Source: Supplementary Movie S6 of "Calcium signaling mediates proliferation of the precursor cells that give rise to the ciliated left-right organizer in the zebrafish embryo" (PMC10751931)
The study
The authors study dorsal forerunner cells (DFCs), the precursors of Kupffer's vesicle, the ciliated left-right organizer of the zebrafish embryo. They use drugs and live imaging to ask what controls DFC proliferation and what calcium does in these cells.

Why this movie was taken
It is the drug condition to compare with a DMSO control. A live Tg(act2b:GCaMP6f); Tg(sox17:EGFP-caax) embryo was treated with 1 μM thapsigargin, an inhibitor of the SERCA calcium pump, at 60% epiboly for 60 min; DFCs were imaged at 70% epiboly. GCaMP6f is expressed in all cells and brightens when calcium rises; EGFP-caax marks DFC membranes. Both appear in one cyan-hot colour scale (black/blue low, white high; bar 0-255). Single panel, maximum projection of the whole DFC cluster. About 15 s per frame, 41 frames, clock 0:00:00 to 0:10:00 (h:min:s). Scale bar 10 µm.

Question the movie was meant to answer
What does the calcium signal do over time in DFCs and surrounding cells after this treatment?

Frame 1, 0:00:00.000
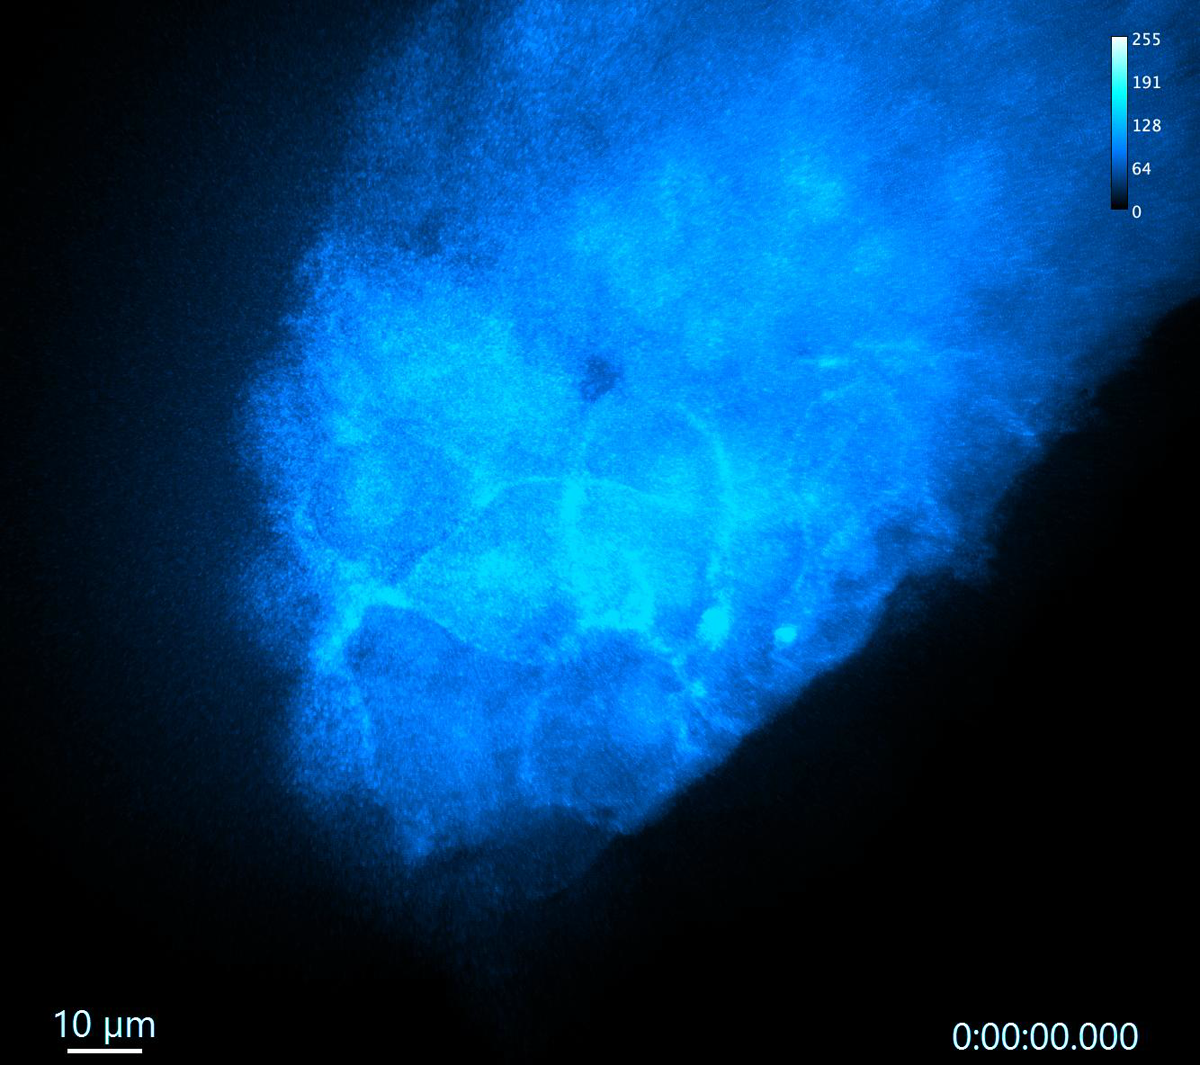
Dorsal forerunner cells (DFCs) travel as a cluster at the dorsal margin ahead of the spreading blastoderm, and later form Kupffer's vesicle, whose cilia drive the flow that sets left and right. Like other cells, they keep cytosolic calcium low partly because SERCA pumps it into the endoplasmic reticulum (ER). That store can then be released in brief transients, typically through IP3 receptors. Thapsigargin blocks the pump, so the ER leaks without refilling. In other cells this raises cytosolic calcium and often opens store-operated entry at the plasma membrane, while prolonged depletion can abolish release-dependent transients. The movie tests which outcome prevails in DFCs and their neighbours after an hour of drug.

At this moment no cell is in an obvious calcium spike: signal is intermediate across the tissue, with nothing whole-cell near the top of the scale. EGFP-caax outlines several large, rounded DFCs, roughly 20 µm across, still in contact. Cell interiors differ modestly, the central ones brighter than those at one end of the cluster, possibly from higher calcium, but overlap in the projection and membrane EGFP add to the same signal. Surrounding cells give a diffuse, patchy glow, as bright as the central DFCs. The matching DMSO movie opens with DFC interiors about a quarter dimmer on the same bar. That hints at a raised calcium baseline under the drug, but differences in expression, depth or display settings could also produce it.

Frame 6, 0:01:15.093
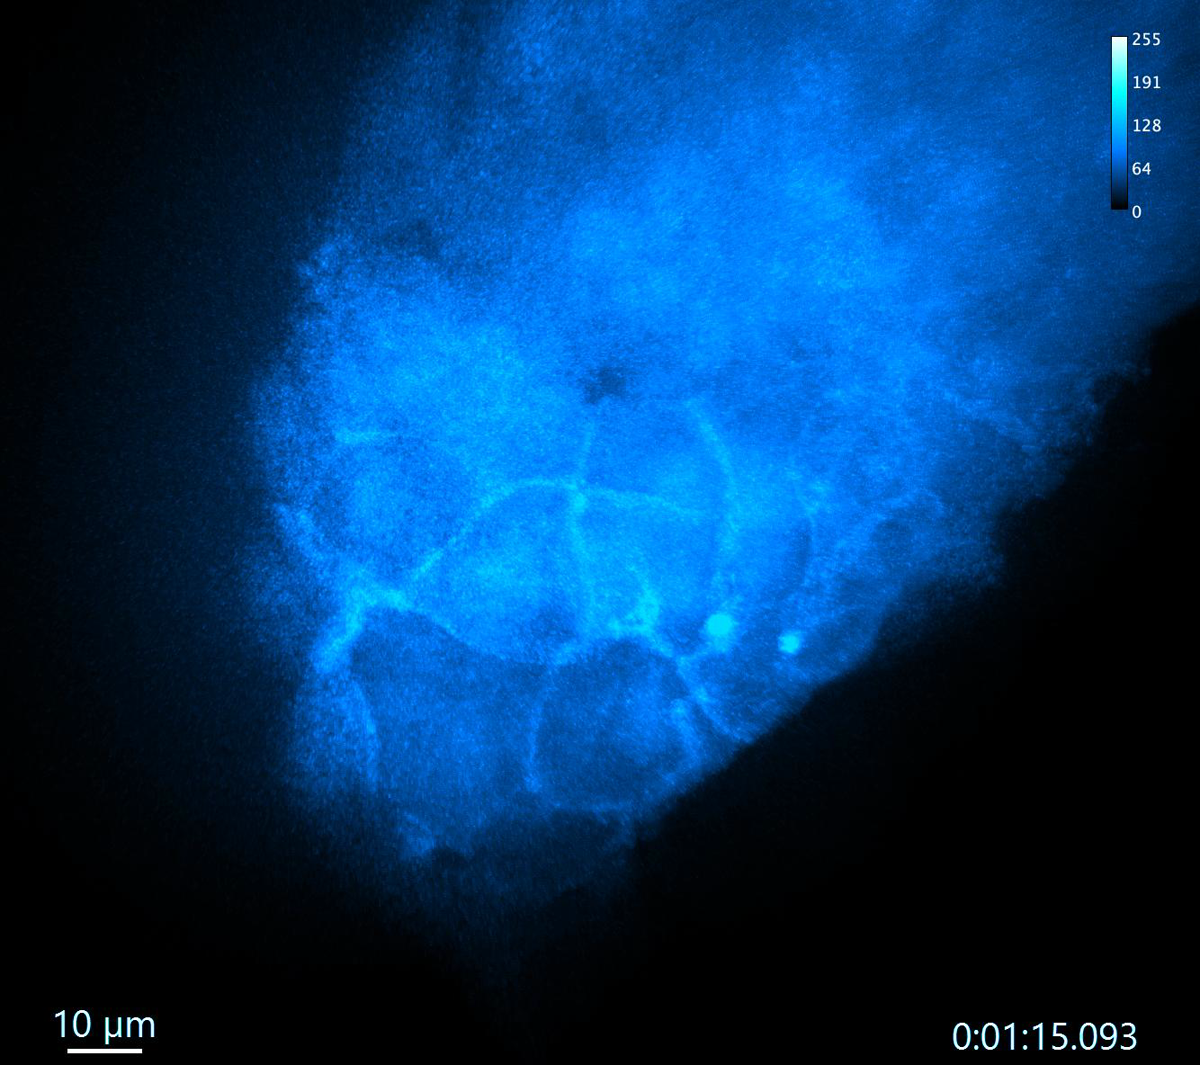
Neither the DFCs nor their neighbours fire a calcium transient in these 75 seconds. Instead, the GCaMP6f signal sinks gradually in nearly every cell, by about 15% overall, with no single cell flashing and no wave passing between cells. At 15 s sampling, very brief events could be missed.

The central DFCs and the surrounding tissue lose similar shares, about one sixth, so this is not a change peculiar to the centre of the cluster. The EGFP-caax borders and two bright puncta near the margin stand out more clearly: border signal above the local haze hardly changes while the haze drops. Interiors losing more than membranes would fit cytosolic calcium drifting down, perhaps as plasma-membrane pumps and exchangers export it while SERCA is blocked. Photobleaching could still contribute, because the two fluorophores may bleach at different rates, so I would not call this a calcium fall yet. The silence fits depleted ER stores, but over so short a window it could also be an ordinary pause. The DFCs keep their contacts and barely rearrange.

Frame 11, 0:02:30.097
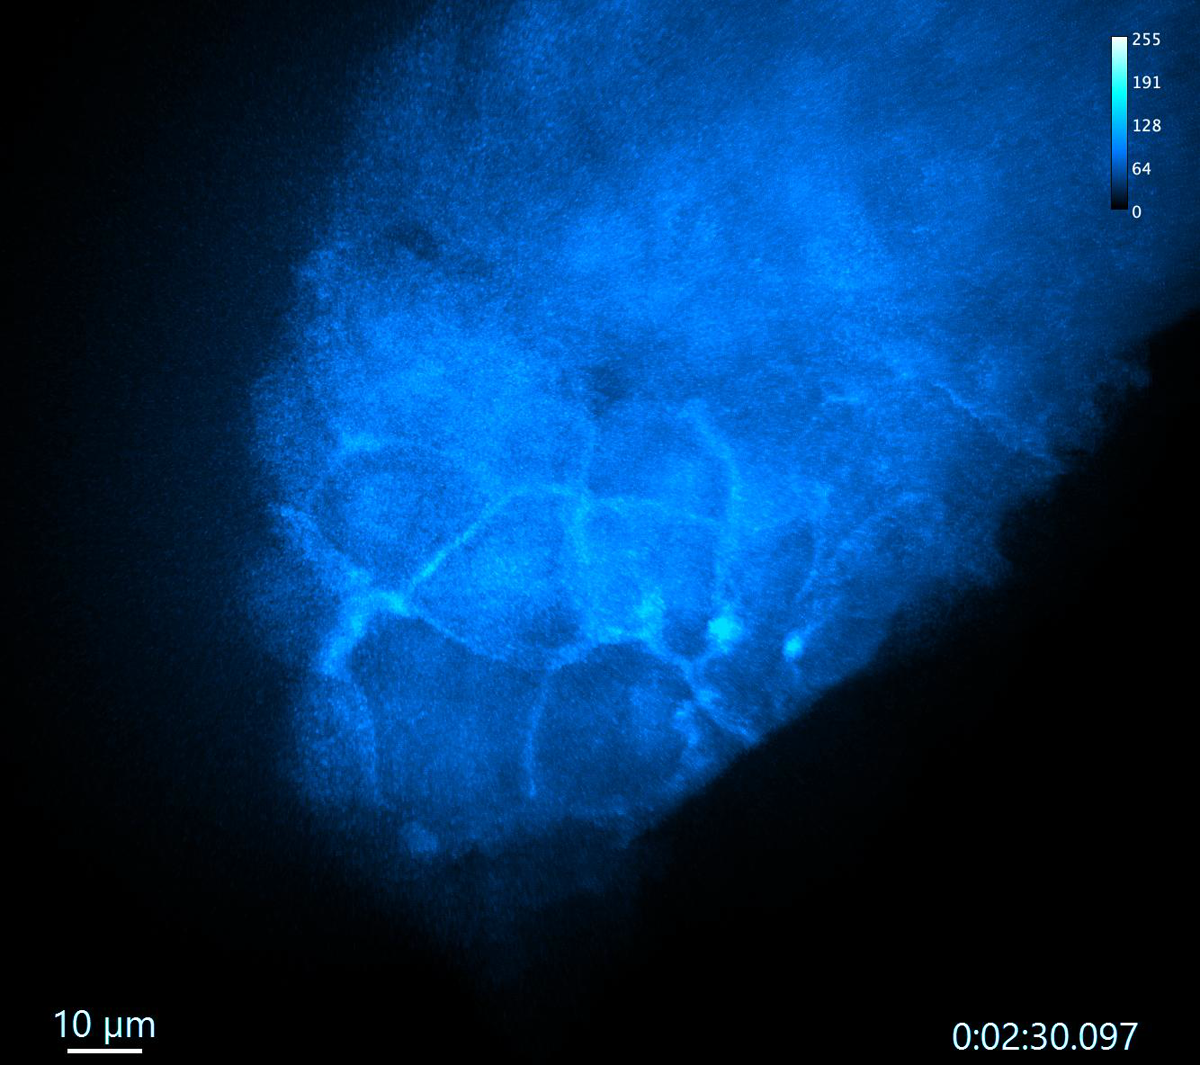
Calcium stays quiet for another 75 seconds: no DFC or neighbouring cell flares, and the GCaMP6f signal keeps sinking smoothly, now about a quarter below its start. The surrounding cells dim along with the central DFCs, whose interiors still remain brighter than those at the end of the cluster. Most of the loss so far is in the diffuse signal: EGFP-caax borders keep nearly all their contrast above it. In the matching DMSO movie the tissue hardly dims over the same time. Both points make simple bleaching a weaker explanation and a fall in cytosolic calcium a stronger one, if the two embryos were lit alike. There is no fresh, tissue-wide rise from ER leak or store-operated entry in this window, though an elevation established during the hour of drug could be what is now running down.

The DFCs remain in contact and remodel only slightly. One border between central cells straightens, and thin membrane lines beside the cluster, near the tissue edge, become easier to follow. These are probably EGFP-caax-marked borders or processes emerging as the GCaMP6f haze weakens or as cells shift in depth; I cannot call them new protrusions. The bright puncta persist in place, so they do not behave like brief calcium release, and membrane-rich EGFP accumulations seem likelier.

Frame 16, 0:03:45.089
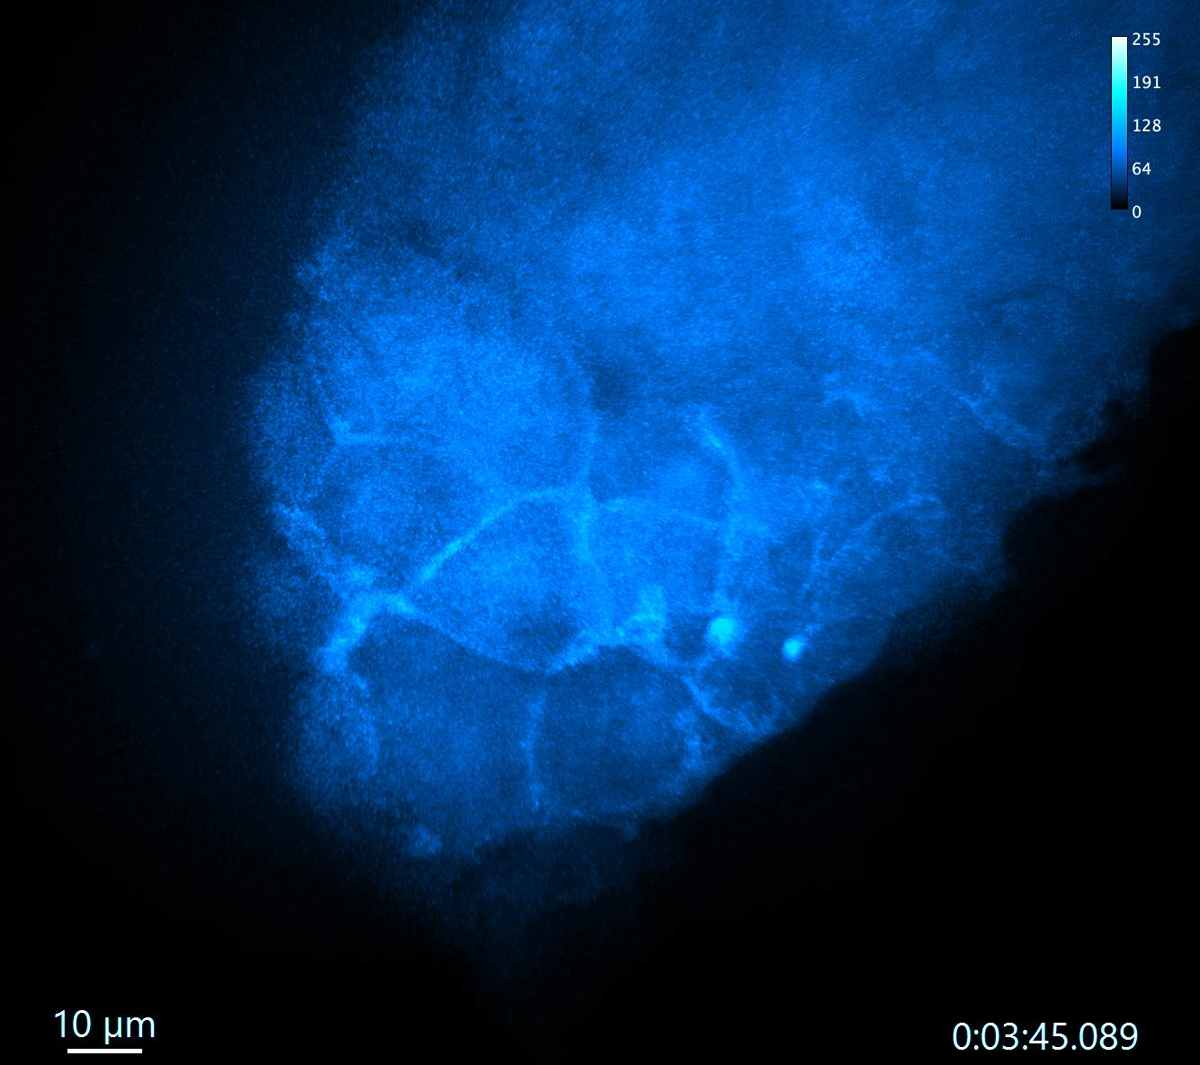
The DFCs and their neighbours remain silent, now for 3 min 45 s: no cell flares, and no wave crosses the tissue. By this clock time the matching DMSO embryo has already shown whole-cell flashes, at 2:30 and 3:30, so the quiet begins to look like more than an ordinary pause. It fits ER stores too depleted to support release, although two flashes are too few to set a rate. GCaMP6f dims only slightly over this interval, with the central DFCs still brighter than those at the end of the cluster. A decline that slows this much could be calcium settling, or bleaching running its course.

At the tissue edge beside the cluster, a thin process about 10 µm long comes to project past the margin, becoming clear midway through the interval. It could be an actin-driven protrusion or a strand left as the adjacent edge retracts, and its owner is uncertain. A straight, stationary cut in the nearby signal suggests that part of this edge is set by image processing, so the process is only tentatively a cell movement. It appears without any resolved local calcium flash. Within the cluster, DFC contacts hold, with only slight bending of borders.

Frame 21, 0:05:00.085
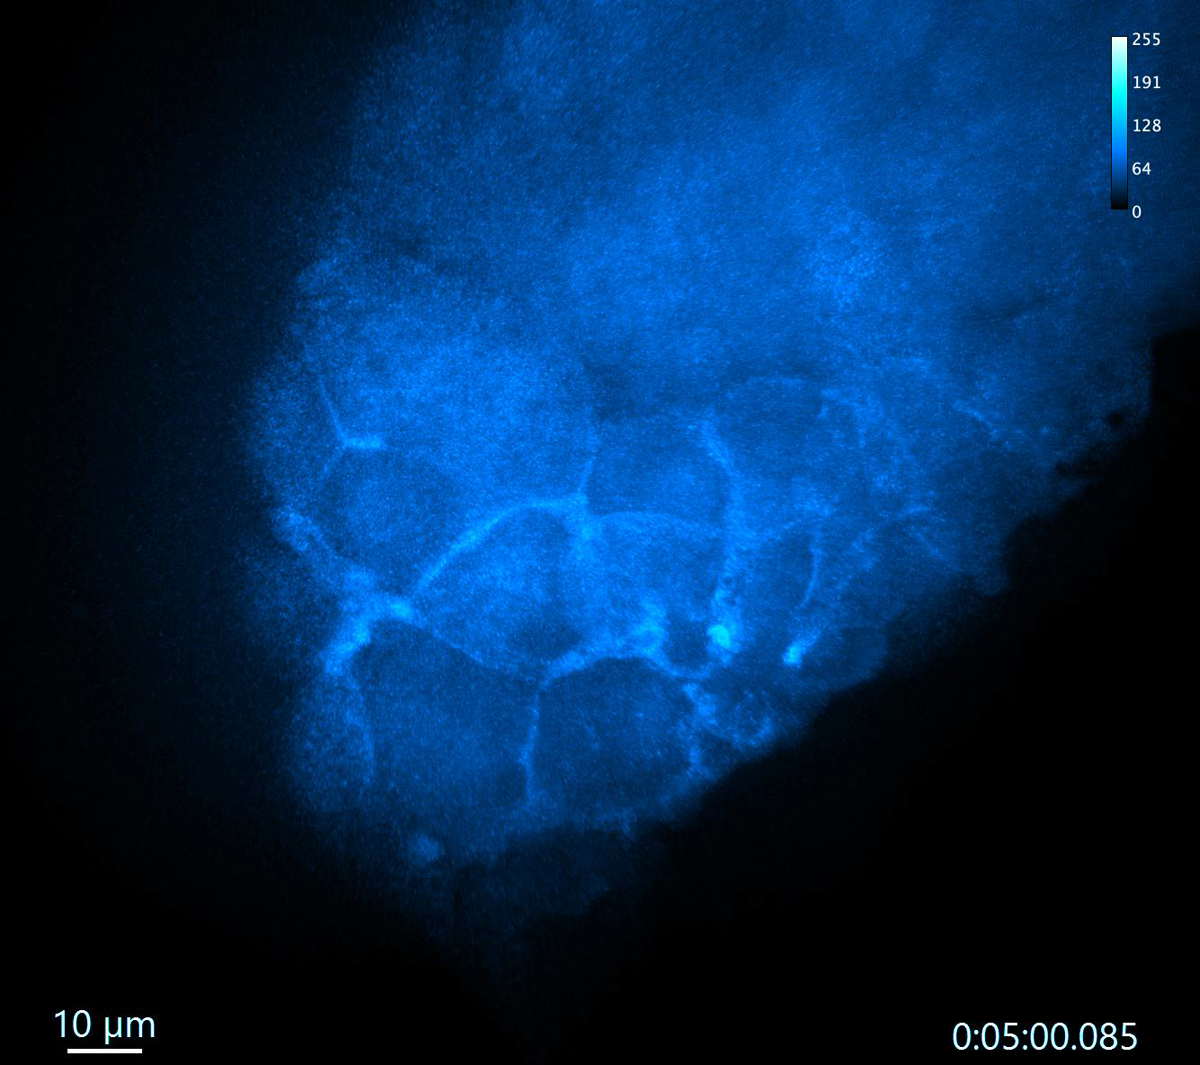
The DFCs and surrounding cells complete five minutes without a resolved calcium flash or travelling wave. GCaMP6f had almost levelled, but from about 4:15 its fall resumes, taking roughly a tenth of the remaining signal in both DFCs and neighbours by 5:00. There is still no sign of a fresh calcium rise from ER leak or entry. Steady bleaching alone should slow and not speed up again, so calcium falling further, or the tissue shifting relative to the imaged depth, probably contributes. The lengthening silence is compatible with depleted stores; the matching DMSO embryo has flashed at least three times by this clock time.

The DFCs meanwhile remain mechanically active. A lower cell's border becomes more arched where it meets its neighbours, while the junctions hold, probably through small shifts in cortical tension and adhesion. EGFP-caax reveals another rounded outline at the side of the cluster, more likely a cell exposed by falling haze or depth movement than a newly formed one. One bright punctum elongates in line with a membrane border, strengthening its reading as membrane-rich EGFP.

At the tissue edge, the gap beside the thin process narrows with dim tissue and the process stops standing out. This could be local spreading of the edge, movement in depth, or the processed image boundary changing.

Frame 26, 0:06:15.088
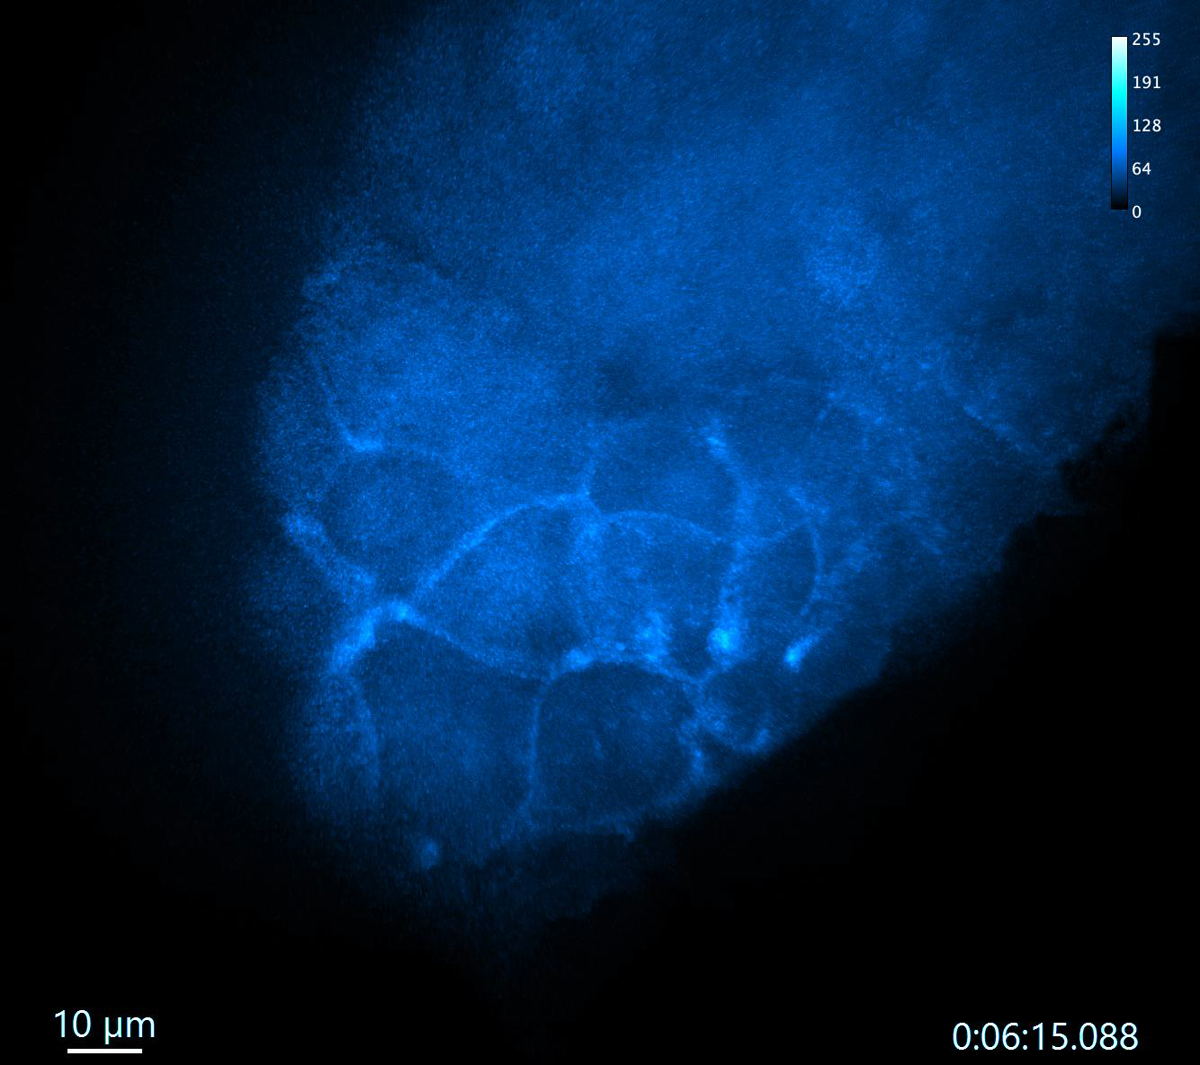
The DFCs and their neighbours stay calcium-quiet through 6 min 15 s, with no resolved flash or wave, but GCaMP6f falls steadily and substantially, losing about 17% of its signal in 75 seconds in both. This is proportionally as fast as at the start. EGFP-caax borders now lose contrast too, which they barely did in the first minutes, so part of this second fall is probably optical, such as a small depth shift, on top of any drop in calcium. One rounded patch in the surrounding tissue remains slightly brighter throughout, so it looks like a stable difference in reporter level, resting calcium or depth and not a transient. The prolonged quiet still fits depleted ER stores.

Cell shape continues to change without a detectable calcium event. A small cell between the larger DFCs and the margin shows a more complete rounded outline, and its neighbours keep their junctions. This could reflect cortical tension rounding it up, or simply a change in depth. At the tissue edge, the dark gap beside the straight membrane line, which already ran to the margin, opens wider again. The edge may be withdrawing locally, but the adjacent fixed, straight cut in the signal means image processing could also shape it, so I do not assign it to cell contractility.

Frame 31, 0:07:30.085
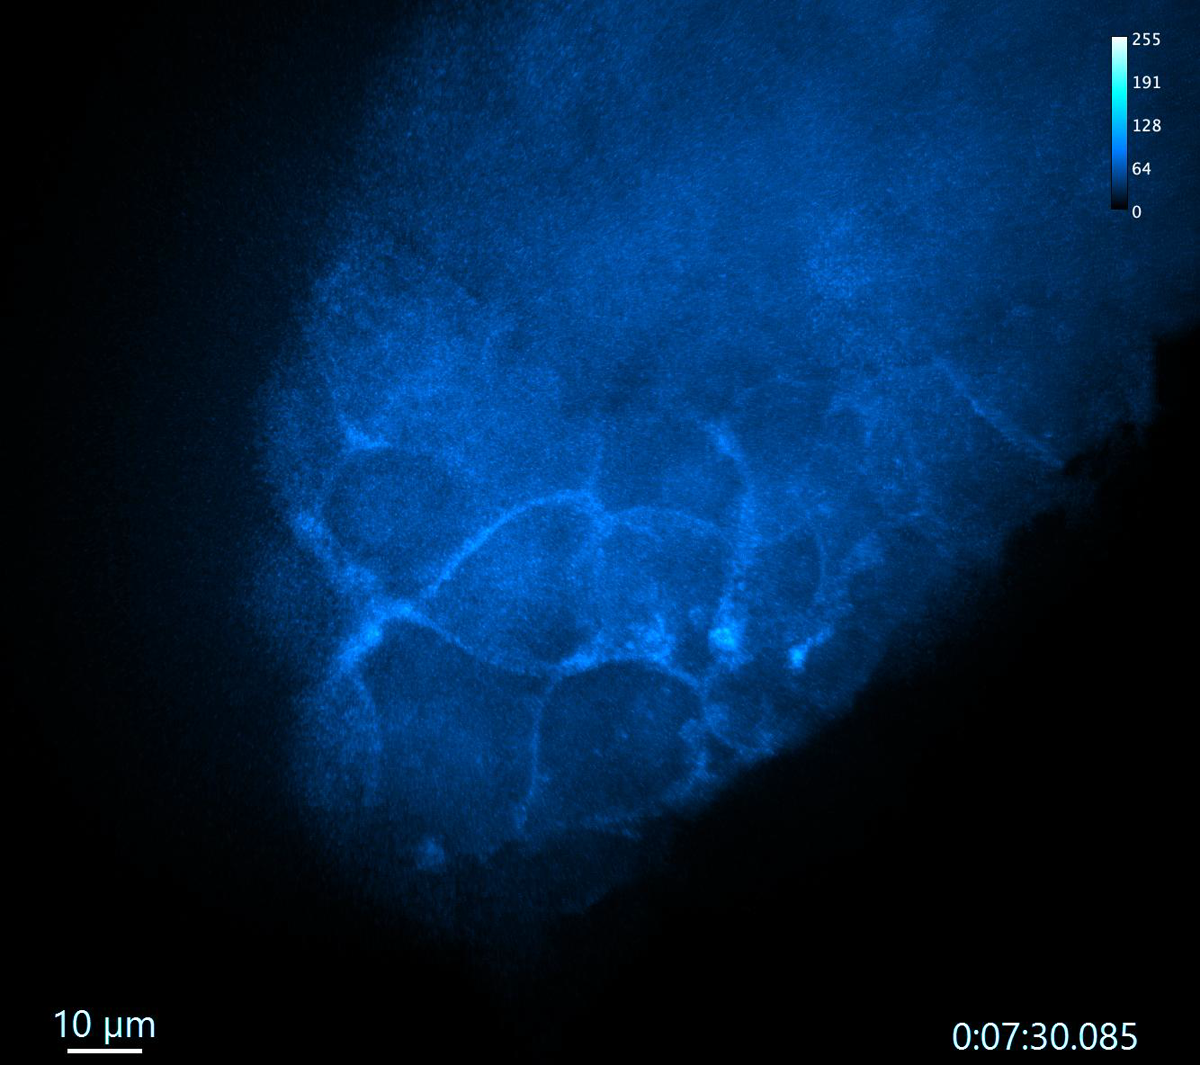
The DFCs and their neighbours still do not fire, so the quiet now spans seven and a half minutes, with no resolved flash or wave. GCaMP6f slips only slightly further, about 5%, as the second fall ends near 6:30 and the signal flattens. EGFP-caax borders level off with it. The rounded patch in the surrounding tissue fades with everything else but stays about one sixth brighter than its surroundings, even though its outline is harder to see. It neither flares nor drops out, so a stable difference in reporter level, resting calcium or depth remains the better reading.

The DFCs keep adjusting shape within a held set of contacts. The large lower cell rounds its shoulder where it meets the small marginal cell, smoothing the earlier kink, while that small cell's outline becomes less complete. Its rounding was therefore short-lived, and probably reflected a small change in cortical tension or depth. At the tissue edge, dim tissue partly refills the gap while the straight membrane line persists; with part of that boundary probably set by image processing, I do not read this as cell movement. The DFC adjustments proceed without a detectable calcium transient.

